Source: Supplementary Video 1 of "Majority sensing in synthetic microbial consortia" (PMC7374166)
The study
The authors engineer two E. coli strains that signal to each other through quorum-sensing molecules, and ask how gene expression relates to the make-up of the mixed population. The "cyan" strain makes C4-HSL and carries sfCFP; the "yellow" strain makes 3OHC14-HSL and carries sfYFP. Each strain's signal induces, in the other strain, a repressor of that strain's own signal synthase and fluorescent protein.

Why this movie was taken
To follow the consortium over time where strain proportions are not held fixed. Both strains were mixed equally and loaded into a "Hallway" microfluidic device, whose small cell-trapping chambers lie beside a media flow channel. Fresh LB with antibiotics and 2 mM xylose flows continuously, without IPTG or ribose. One trap is shown as a merge of phase contrast (grey), sfCFP (cyan) and sfYFP (yellow). Colour reports reporter expression; a cell with its reporter off is visible only in phase contrast, whichever strain it is. 100x objective; one frame every 6 min, printed clock 0 to 882 min. Scale bar 50 µm.

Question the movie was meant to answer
How do strain proportions and the fluorescence of each strain change over time in the trap, and are they related?

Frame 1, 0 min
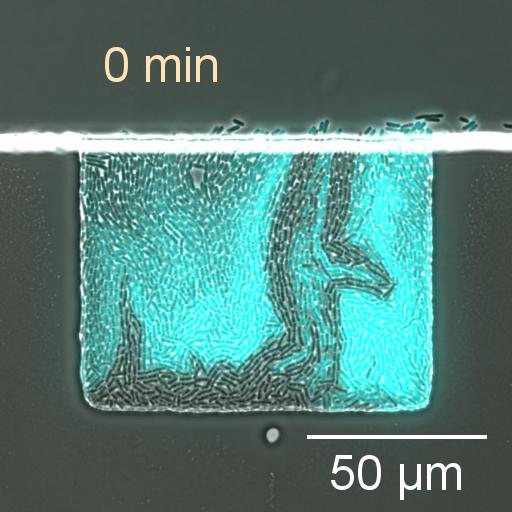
Two E. coli strains share a trap that opens onto a media channel. Growth packs the chamber, dividing cells push their neighbours toward the opening, and flow carries away the overflow, so strain proportions can drift with lineage position as well as growth rate. The circuit is mutual repression: C4-HSL from the sfCFP strain induces a repressor in the sfYFP strain, shutting off its synthase and reporter, and 3OHC14-HSL does the reverse. A majority should therefore silence the minority, and the movie asks whether expression follows composition.

At the start the sfCFP strain dominates: most cells express its reporter, and no sfYFP is evident. Non-fluorescent cells line much of the back wall and run in columns to the opening. They are probably sfYFP-strain cells repressed by C4-HSL, since their borders with expressing cells are sharp, as expected of clonal lineages, but the merge alone cannot prove identity. If so, they make little 3OHC14-HSL, which would leave sfCFP expression unchecked. sfCFP is weaker in the region near the opening farthest from the columns, possibly through faster growth dilution, though other cells near the opening are bright. The silent cells' hold on the back wall could matter, because descendants there are less readily flushed out.

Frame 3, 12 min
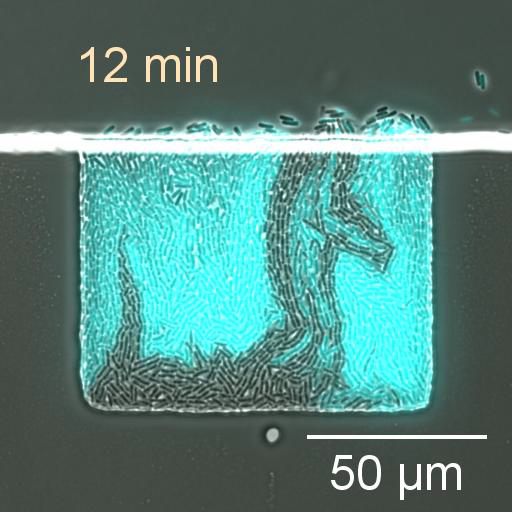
The sfCFP strain is raising its expression while growth carries its cells toward the channel. sfCFP now brightens much of the previously dim region by the opening, though cells nearest the channel remain weaker. Outflow of bright cells from deeper in the trap contributes: the tip of the narrow silent column has moved about 10 µm toward the opening. The bright zone seems to have spread farther than that, so dim cells are probably also accumulating reporter. This weakens my earlier idea of steady growth dilution near the opening; the dimness now looks more like a passing state, perhaps recovery after loading.

The silent cells stay non-fluorescent, yet they are growing. Their layer along the back wall is slightly thicker, and their columns and fold shift toward the opening without breaking up. No sfYFP appears. If these are sfYFP-strain cells, repression has silenced their reporter without stopping division, so they can gain ground from the back wall while contributing little 3OHC14-HSL.

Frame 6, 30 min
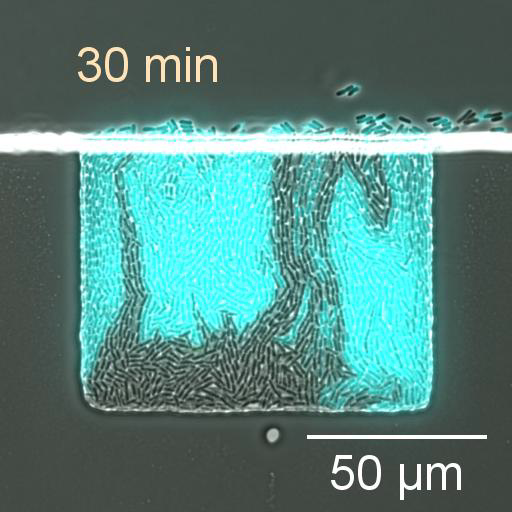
The silent cells are gaining ground because they hold much of the back wall, not because they visibly outgrow the sfCFP strain. Their layer there has thickened from about 13 to 19 µm, while the tip of the narrow silent column has been carried about 20 µm, almost to the opening. Both shifts fit one stretching flow, faster toward the opening, with biomass doubling roughly every 35 min. Cells at the back thus leave descendants in the trap, while both types near the opening are lost to the channel and the folded silent group is being expelled. sfCFP cells still hold one back corner, but dim and silent cells already lie intermixed along the back wall between that corner and the silent layer.

Strong sfCFP now reaches the opening between the silent columns. Export of bright cells accounts for its position, yet cells followed with the flow keep their brightness while growth should dilute a stable reporter by about 30%, so they are still making it. sfCFP stays weaker in the strip beside the far side wall, for unclear reasons. A very faint sfYFP trace has appeared from about 18-24 min in one small group at the sfCFP border, too weak to mean that repression has lifted.

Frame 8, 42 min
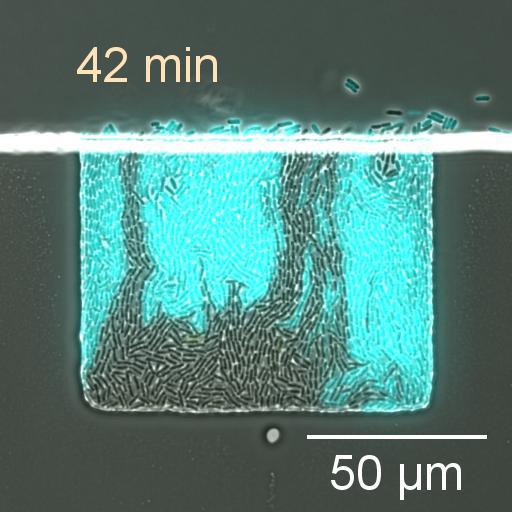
A few cells in the silent layer now show faint but clearer sfYFP, firmer evidence that sfYFP-strain cells are there. The clearest are the group close to the sfCFP border that already carried a trace at 30 min; weaker traces now appear in a few cells elsewhere in the layer. The signal is too weak and local to mean that the repression has lifted. It could be leaky expression or residual reporter. C4-HSL should diffuse across the trap within a minute or so, so cell-to-cell variation is a likelier cause than a local gap in signal.

Meanwhile, the silent layer has thickened to roughly 24 µm and its narrow column now reaches the opening. The folded silent group is nearly expelled. The column's kink and the fold move away from the back wall in similar proportion, again fitting a doubling time near 35 min for both strains. Bright sfCFP cells still abut silent ones, so the shift in composition has not yet visibly reduced sfCFP expression.

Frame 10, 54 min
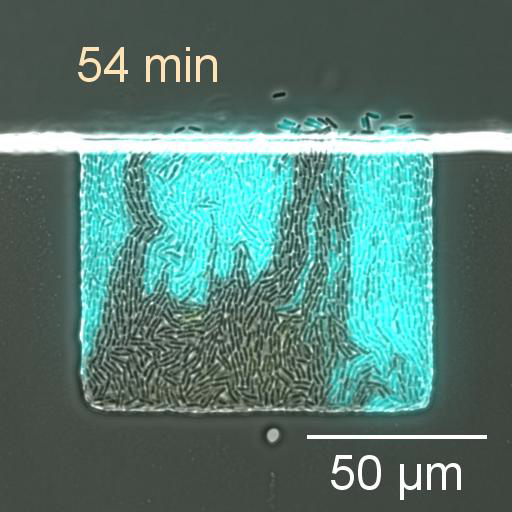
The circuit appears to be starting to tip toward the sfYFP strain. Faint sfYFP now spreads through many cells in the middle of the back layer, after scattered traces at 48 min, so the 42-min trace looks less like isolated leakiness and more like the first sign of repression easing. The layer is now typically about 32 µm thick, thinner only where sfCFP lobes dip into it, and the other silent group by the opening has been expelled. With fewer sfCFP cells left, C4-HSL has probably fallen, though expression still needs time to build up.

The central sfCFP cells have dimmed, including those around a clump of crosswise cells that can be followed toward the channel, so transport alone does not explain it. Followed with the flow, they have lost roughly 5-15%, less than the 20% that growth would dilute a stable reporter in 12 min. Cells that earlier at least held their brightness now fall behind dilution, so synthesis has slowed rather than stopped, perhaps from rising 3OHC14-HSL. The sfCFP cells nearer the far side wall remain mostly bright, and the silent columns still show no clear sfYFP, so the response is uneven.

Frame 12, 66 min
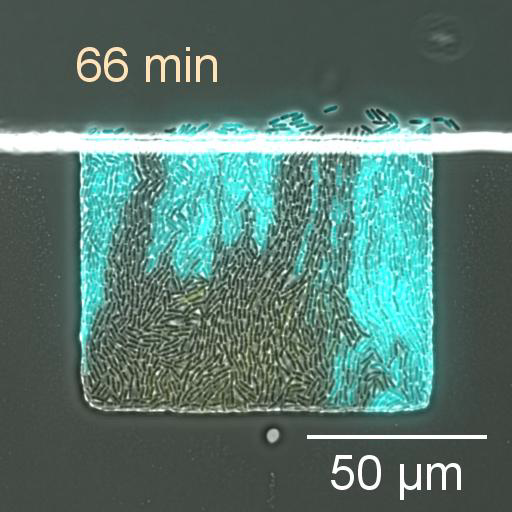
The sfCFP strain is now losing expression more widely, along with ground, while the sfYFP strain's derepression spreads only slowly. sfCFP has dimmed through the central group and now also toward the opening in the group by the far side wall, which I had described as mostly bright. Deeper cells in that group stay bright, so a uniform imaging change is unlikely. The back layer has thickened from about 32 to 41 µm, fitting the same growth rate, and central cells followed with the flow have dimmed by 10-20%, which dilution of remaining reporter could nearly cover. Adjacent central lineages now differ in brightness, suggesting cell-to-cell variation in repression or inherited reporter.

Faint sfYFP extends through more of the middle and rear of the back layer. One brighter cluster has been carried toward the opening, consistent with its cells and descendants retaining reporter. The columns remain largely non-fluorescent. Rising 3OHC14-HSL could explain the sfCFP decline, but neither signal is measured. sfCFP cells keep their back corner, so that strain still has a protected foothold.

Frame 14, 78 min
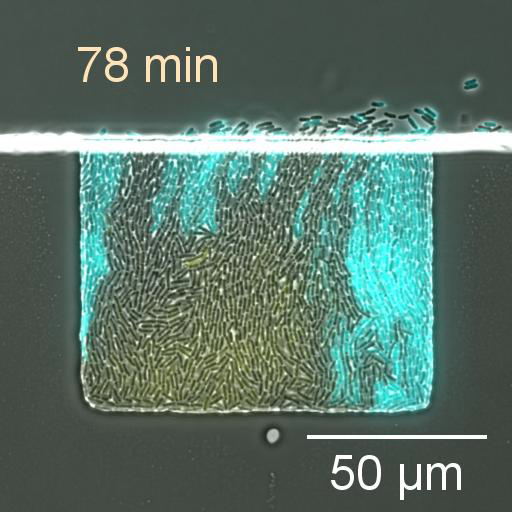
The sfYFP strain is now making its reporter faster than growth dilutes it. Faint sfYFP has strengthened and spread through much of the middle and rear of the back layer. At the same time, the layer grew from about 41 to 58 µm, its front also filling in between the retreating sfCFP lobes, and its brightest cluster moved about 10 µm toward the opening, fitting a doubling time near 30 min. Such growth should dilute a stable reporter by roughly a quarter, so the rise needs new synthesis or maturation. This strengthens the case for easing repression, probably as C4-HSL falls. The columns and leading part of the layer still lack clear sfYFP, so the response remains uneven.

The sfCFP strain keeps retreating: its central lineages are dimmer and shrinking as they are pushed out, while part of the group by the far side wall stays bright. Its back corner persists as a mosaic of adjacent bright, dim and silent cells. That mosaic descends from dim and silent cells that lay along the back wall beside the corner from the first frames, so it is inherited variation rather than a new switch-off, and the strain of its silent cells is uncertain.

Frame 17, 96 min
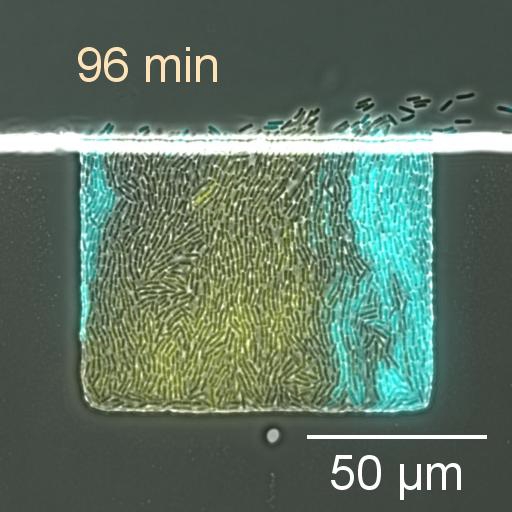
The sfYFP strain now holds most of the trap, and its derepression is deepening. Its growth has pushed the last central sfCFP groups into the channel, so its front reaches the opening. The brightest sfYFP cluster moved about 18 µm, again fitting a doubling time near 35 min. sfYFP nevertheless strengthened in the rear and spread faintly forward, so synthesis is outpacing dilution. Expression remains weaker toward the opening, where washout should lower C4-HSL; a simple signal gradient therefore does not explain the pattern, and differences between lineages or in physiology are likelier.

The sfCFP strain keeps its back corner and feeds a broad band along that side wall. The brightest part of this band has dimmed modestly on its way to the opening, which dilution alone could explain. Most of the band still expresses strongly, so this minority is not yet silenced. The strip along the opposite wall has lost its contact with the back wall and is receding with the flow, so it will probably be flushed out.

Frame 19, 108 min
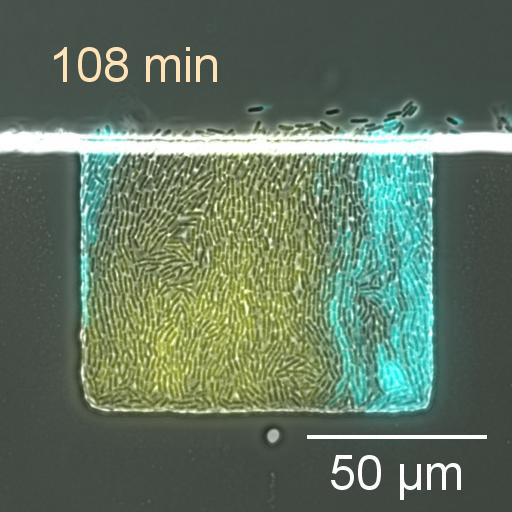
The mutual-repression circuit is moving further toward the sfYFP strain, while the sfCFP minority dims over part of its ground without yet being shut off. sfYFP has strengthened in the rear and centre, and a continuous though weaker signal reaches the opening. The crosswise cells in the mid-trap keep moving channelward at a rate that fits doubling in about 35 min. Export therefore explains some of the forward spread, but brightening at the back needs continued reporter production: followed with the flow, the sfYFP cells have gained about 30-50% in 12 min.

In the sfCFP band, cells beside the wall and toward the opening have dimmed, partly because flow has brought up dimmer cells from behind. Followed with the flow, they have lost only about 5-15%, less than the roughly 20% expected from dilution, so they are still making reporter, though not fast enough to hold their level. That could reflect partial repression as 3OHC14-HSL rises. A compact group in the back corner stays bright and is expanding, suggesting lineage differences in response or inherited reporter. The opposite sfCFP strip is also dimming as it recedes toward the channel.

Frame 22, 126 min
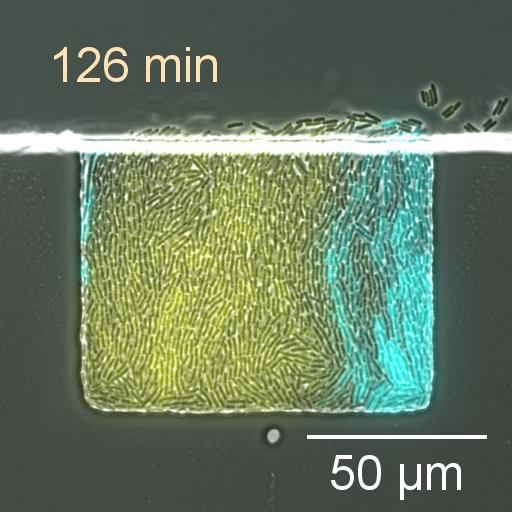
The sfYFP strain is now expressing across nearly its whole territory, while the sfCFP minority holds neighbouring lineages at very different levels. sfYFP has strengthened in cells near the opening that were barely fluorescent. The crosswise cells ahead of them moved about 20 µm channelward, so export delivers some of this signal, but growth with a doubling time of 30 to 40 min makes continued synthesis necessary.

The sfCFP band keeps roughly the same footing on the back wall, yet its portion at the opening has become dim and patchy. A non-fluorescent pocket inside the band has elongated toward the opening. Its cells lack sfYFP although that strain is now switched on nearby, and they grade into dim sfCFP cells, so they are probably non-expressing sfCFP-strain cells. They descend from cells that were already silent beside the back corner in the first half hour, before sfYFP rose, so rising 3OHC14-HSL cannot be what first silenced them; they have more likely stayed off. The bright back-corner group has stretched forward and brightened slightly despite growth, so those cells must still make reporter. The opposite strip keeps receding, its rear edge now about 34 µm from the back wall.

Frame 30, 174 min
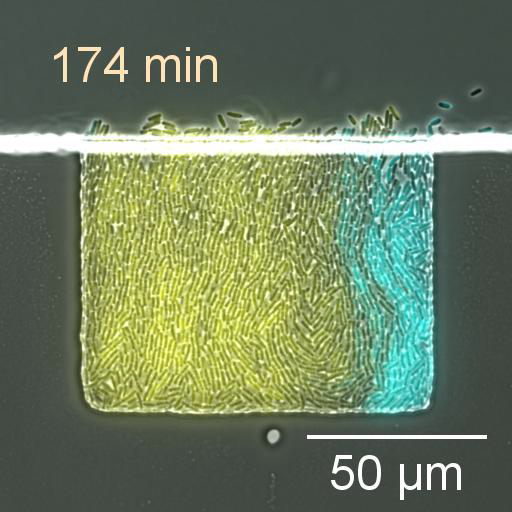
The trap is settling into two unequal domains: an sfYFP majority that has deepened its expression, and an sfCFP minority that persists from its back corner, still expressing but on less ground. The opposite sfCFP strip has been flushed out, about when a 35-min doubling time predicts for cells without back-wall footing. sfYFP has strengthened through the centre and to the opening, so reporter synthesis still outpaces dilution.

In the sfCFP band, the bright corner lineage first extended to the opening, displacing much of the dim and silent cells there. About 1.4 doublings should cut a stable reporter to roughly 40%, so its lasting brightness requires continued synthesis. Later the band dimmed modestly, most clearly near the opening, so repression may be partial or delayed. Its expressing footing on the back wall shrank from about 22 to 18 µm, as the dim strand along its inner edge lost its hold there.

A thin silent column survives inside the band. sfYFP is weakest beside the border; since C4-HSL should spread quickly, lineage history is at least as likely a cause as local signal. The border has also buckled, with crosswise sfYFP cells behind it, probably under growth pressure.

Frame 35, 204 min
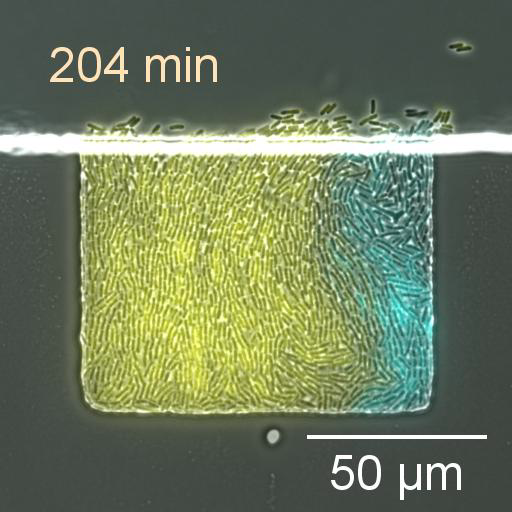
The sfYFP majority now appears to be silencing the sfCFP minority faster than it displaces it. sfCFP has faded progressively, first near the opening and then deeper along the band, until only a patch beside the side wall at mid-depth stays bright. At a 35-min doubling time, cells now at the opening were about mid-trap 30 min ago, where expression was strong. Dilution should leave them roughly 55% of their reporter, yet they have kept only about a third, so synthesis has probably largely stopped, presumably through 3OHC14-HSL-induced repression, with some reporter turnover too. The back corner has dimmed as well, though only to about 60%, no more than dilution, so the corner that still expressed at 174 min was delayed rather than exempt.

The band's footing on the back wall has widened slightly, from about 18 to 22 µm, but just in front of it a wedge of sfYFP cells has begun to pinch the band. Loss of expression thus runs ahead of loss of sfCFP-strain cells. sfYFP meanwhile strengthens toward the border and opening, consistent with falling C4-HSL. Front-first dimming is unexpected if washout lowers 3OHC14-HSL there; growth or lineage differences may contribute.

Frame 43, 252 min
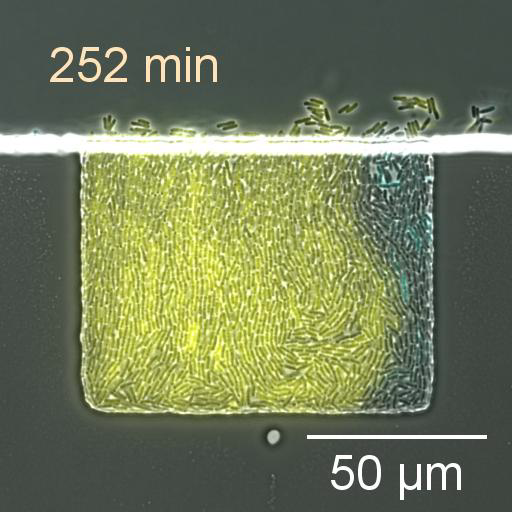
The sfYFP strain has now silenced nearly all the sfCFP minority and is displacing it. sfCFP has faded to traces through the band, including the back corner. The last strong patch was carried channelward, leaving bright cells near the opening and isolated bright cells farther back. Even complete shutoff would leave a stable reporter at about 40-50% after 48 min of growth, yet many cells fall far below that. Repression is probably near complete, and reporter turnover may add to dilution, although display contrast could exaggerate the loss. The stragglers point to cell-to-cell variation.

The wedge of sfYFP cells has grown into a bulge that narrows the band to about 12 µm at mid-depth, and its back-wall footing has shrunk from roughly 22 to 18-19 µm. A traceable bright group near the opening moved only about 47 to 64 µm from the back wall in 24 min, while gaps opened in the loosened cells there. Deeper in the band, however, cells still stretch channelward at a rate fitting doubling near 32 min, so slow growth is not evident; sideways growth of the many crosswise sfYFP cells behind the border is a likelier cause of the lost ground. Meanwhile sfYFP strengthens up to the border, consistent with falling C4-HSL.

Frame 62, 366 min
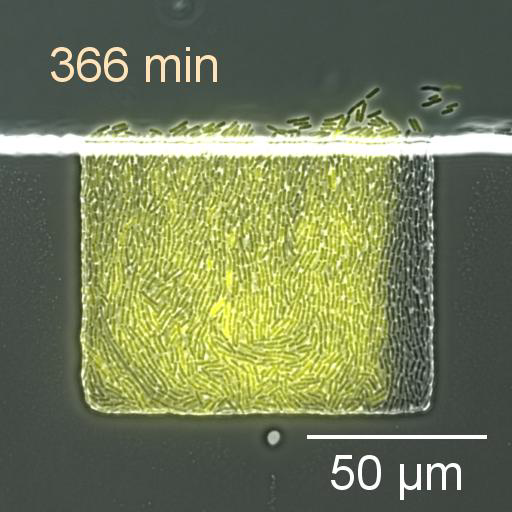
The system has reached a winner state: the sfYFP majority expresses throughout its territory, and the sfCFP minority is fully silenced yet still growing. The last sfCFP traces, which lingered in the back corner to about 306 min, have gone. About three doublings without synthesis would leave roughly a tenth of a stable reporter, so lasting repression plus dilution is enough. The dark band descends continuously from sfCFP cells and lacks sfYFP, so it is almost certainly repressed sfCFP strain.

The displacement I noted at 252 min has largely stalled. Once the wide group at the opening was flushed out by about 276 min, the band straightened into an aligned column: its back-wall footing narrowed from about 19 to 13 µm, mostly after 324 min, while its pinched mid-depth widened from about 10 to 13 µm, so its mean width stayed near 12-14 µm. A bright sfYFP cluster moved from about 10 to 28 µm off the back wall in 54 min, again a 36-min doubling, and the silent column stretches at least as fast. Similar growth on both sides probably keeps the border steady.

sfYFP is now strong right up to the border and no longer clearly rising, suggesting synthesis balances dilution, with C4-HSL presumably low.

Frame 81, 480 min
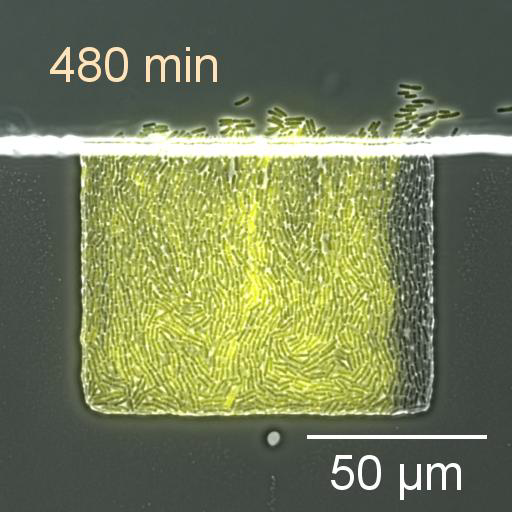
The mutual-repression circuit is holding its winner state through more than three further generations. At a 36-min doubling time, proteins present at 366 min would now be diluted about ninefold, so sustained sfYFP needs continued synthesis. The sfCFP strain's darkness likewise requires continued repression, presumably by 3OHC14-HSL from the majority. No sfCFP cell visibly reactivates.

Cells are replaced beneath this steady expression. The earlier brightest sfYFP lineage was carried out, and a cluster from near the back wall grew into a new streak reaching the opening. Heritable differences in reporter level or its inheritance probably draw out such streaks; export alone can make them.

The silenced sfCFP column still grows and spills into the channel. sfYFP cells bulged into it around 402-420 min, but the bulge was carried channelward and the border straightened. Its back-wall footing is perhaps 1-2 µm narrower, at roughly 11 µm, so displacement is slow at most. This supports similar growth in both strains, with a protected corner preserving the minority regardless of expression.

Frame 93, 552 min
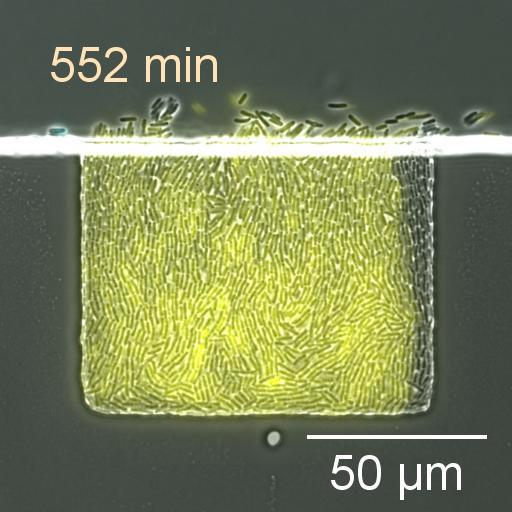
The sfYFP majority is now displacing the silenced minority quickly, after the slow drift seen up to 480 min. Over about two generations the dark column narrowed progressively from roughly 11 to 6 µm at the back wall and mid-depth, staying wider only at the opening, where older displaced cells are still leaving. A growth deficit alone would need to be near 40%, yet silent cells still stream toward the opening as fast as before, at a rate fitting doubling in about 29 min. Sideways pushing is a likelier cause: around 504-528 min the sfYFP cells behind the rear border turned crosswise, and they drifted toward the side wall at about 4 µm per hour, roughly twice the earlier pace, while silent cells stayed aligned with the wall. In simulations of packed traps, crosswise cells likewise invade neighbouring columns [PMC8489724].

Expression still does not follow the shrinking proportion: no sfCFP reappears inside the trap, fitting sustained repression. An sfCFP-bright cell in the channel lies on the apparent upstream side, so it probably came from another trap.

The central sfYFP streak was flushed out, and a cluster moved from about 4 to 17 µm off the back wall, again doubling near 35 min. sfYFP has risen only slightly and stays brighter in the rear than toward the opening, as it has since it switched on.

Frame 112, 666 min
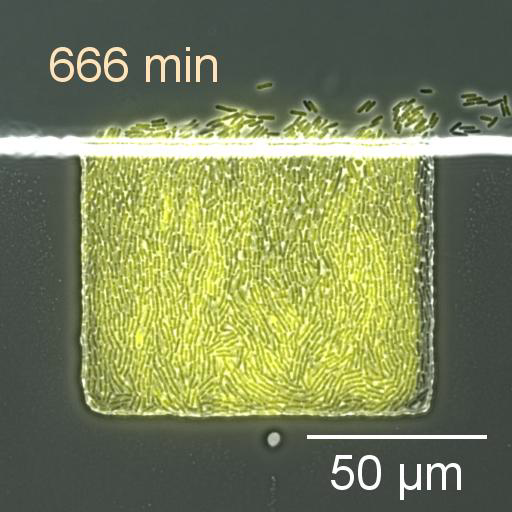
The sfYFP majority is still squeezing the silenced minority toward loss, but in an early burst followed by a near standstill. After the wider part of the dark column at the opening was flushed out, the strip collapsed to about 5 µm by 576 min, when sfYFP cells pinched it to some 2 µm close to the opening. It then lost barely 1 µm in the next 90 min. It is now just a few cell files, about 4% of the trap's width, with a small foothold in the back corner. The crosswise sfYFP cells behind the border were carried out, and by 576-600 min their replacements lay mostly parallel to the wall, which fits the slowdown, although cells near the back are turning crosswise again. A growth deficit would have to be about 20% to produce the whole loss, and silent cells show no slower flow toward the opening.

Expression remains locked: no sfCFP reappears in the trap, as expected if 3OHC14-HSL from the majority keeps the minority repressed. Individual sfYFP streaks have been flushed out and replaced by others, yet expression across the territory is steady or slightly stronger, so synthesis must still be offsetting dilution. Such a small, silent minority probably contributes almost no C4-HSL, leaving little to reverse the state.

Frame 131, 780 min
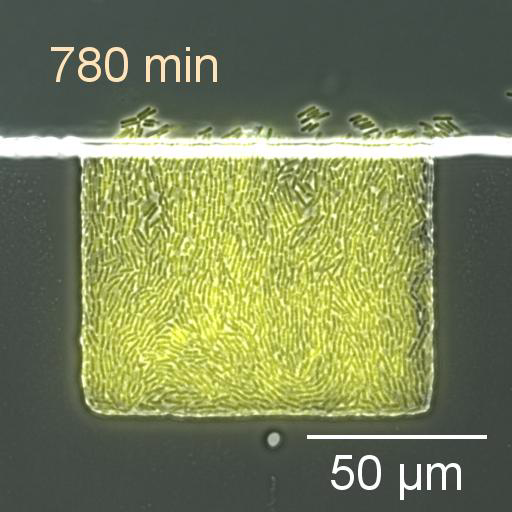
The sfYFP majority has now almost evicted the silenced minority from the back corner, the foothold that had kept it in the trap. sfYFP cells reach almost to the side wall there, and the clearly dark strip now begins roughly 15 µm in front of the back wall. Behind it, the wall is still lined by a greyish margin about 2-3 µm wide, more than along the opposite wall, so a single file of silent cells may remain. The strip stayed continuous and narrow through about 744 min, then thinned at the rear. What remains is a broken, kinked file about 2-5 µm wide, with some cells tilted, probably squeezed by their neighbours. If no founder remains in the corner, a 35-min doubling time predicts washout in about 80 min; any founder left there would prolong it. My 480-min view of the corner as protection holds only while cells occupy it.

No sfCFP reappears, so loss of the strain brings no reactivation. sfYFP persists after about three more doublings, strongest toward the rear. It is weaker in disordered, loosely packed groups near the opening, where growth or physiology may differ.

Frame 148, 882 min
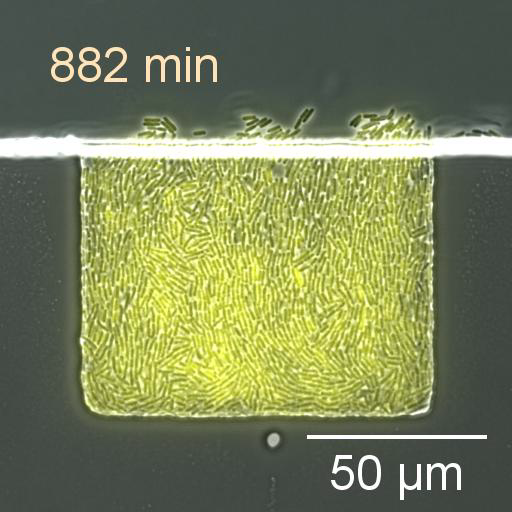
The sfYFP strain now occupies essentially the whole trap, because the repressed minority has washed out without regaining expression. The dark file's rear receded along the side wall more slowly than I predicted because a few silent cells had stayed beside the back corner: a thin remnant lay near the corner at about 804 min, some 15-20 µm forward at 828 min and about 35 µm at 852 min. At 864 min it still filled the outer 30 µm of that wall, and at most a few dim cells remain near the opening now, their identity uncertain. Clearance thus took closer to 100 min than 80. A bright sfYFP group moved from about 30 to 60 µm off the back wall in 30 min, so the majority still doubles about every half hour, though other landmarks fit nearer 35 min.

sfYFP remains strong in the rear and centre but is patchier and weaker toward the opening; physiology or lineage differences could explain this.

Expression and composition were thus linked but not proportional: sfYFP switched on as its strain became the majority, whereas sfCFP was nearly gone by 276 min and fully by 366 min, when its strain still held over a tenth of the trap's width, hours before its near-complete loss.

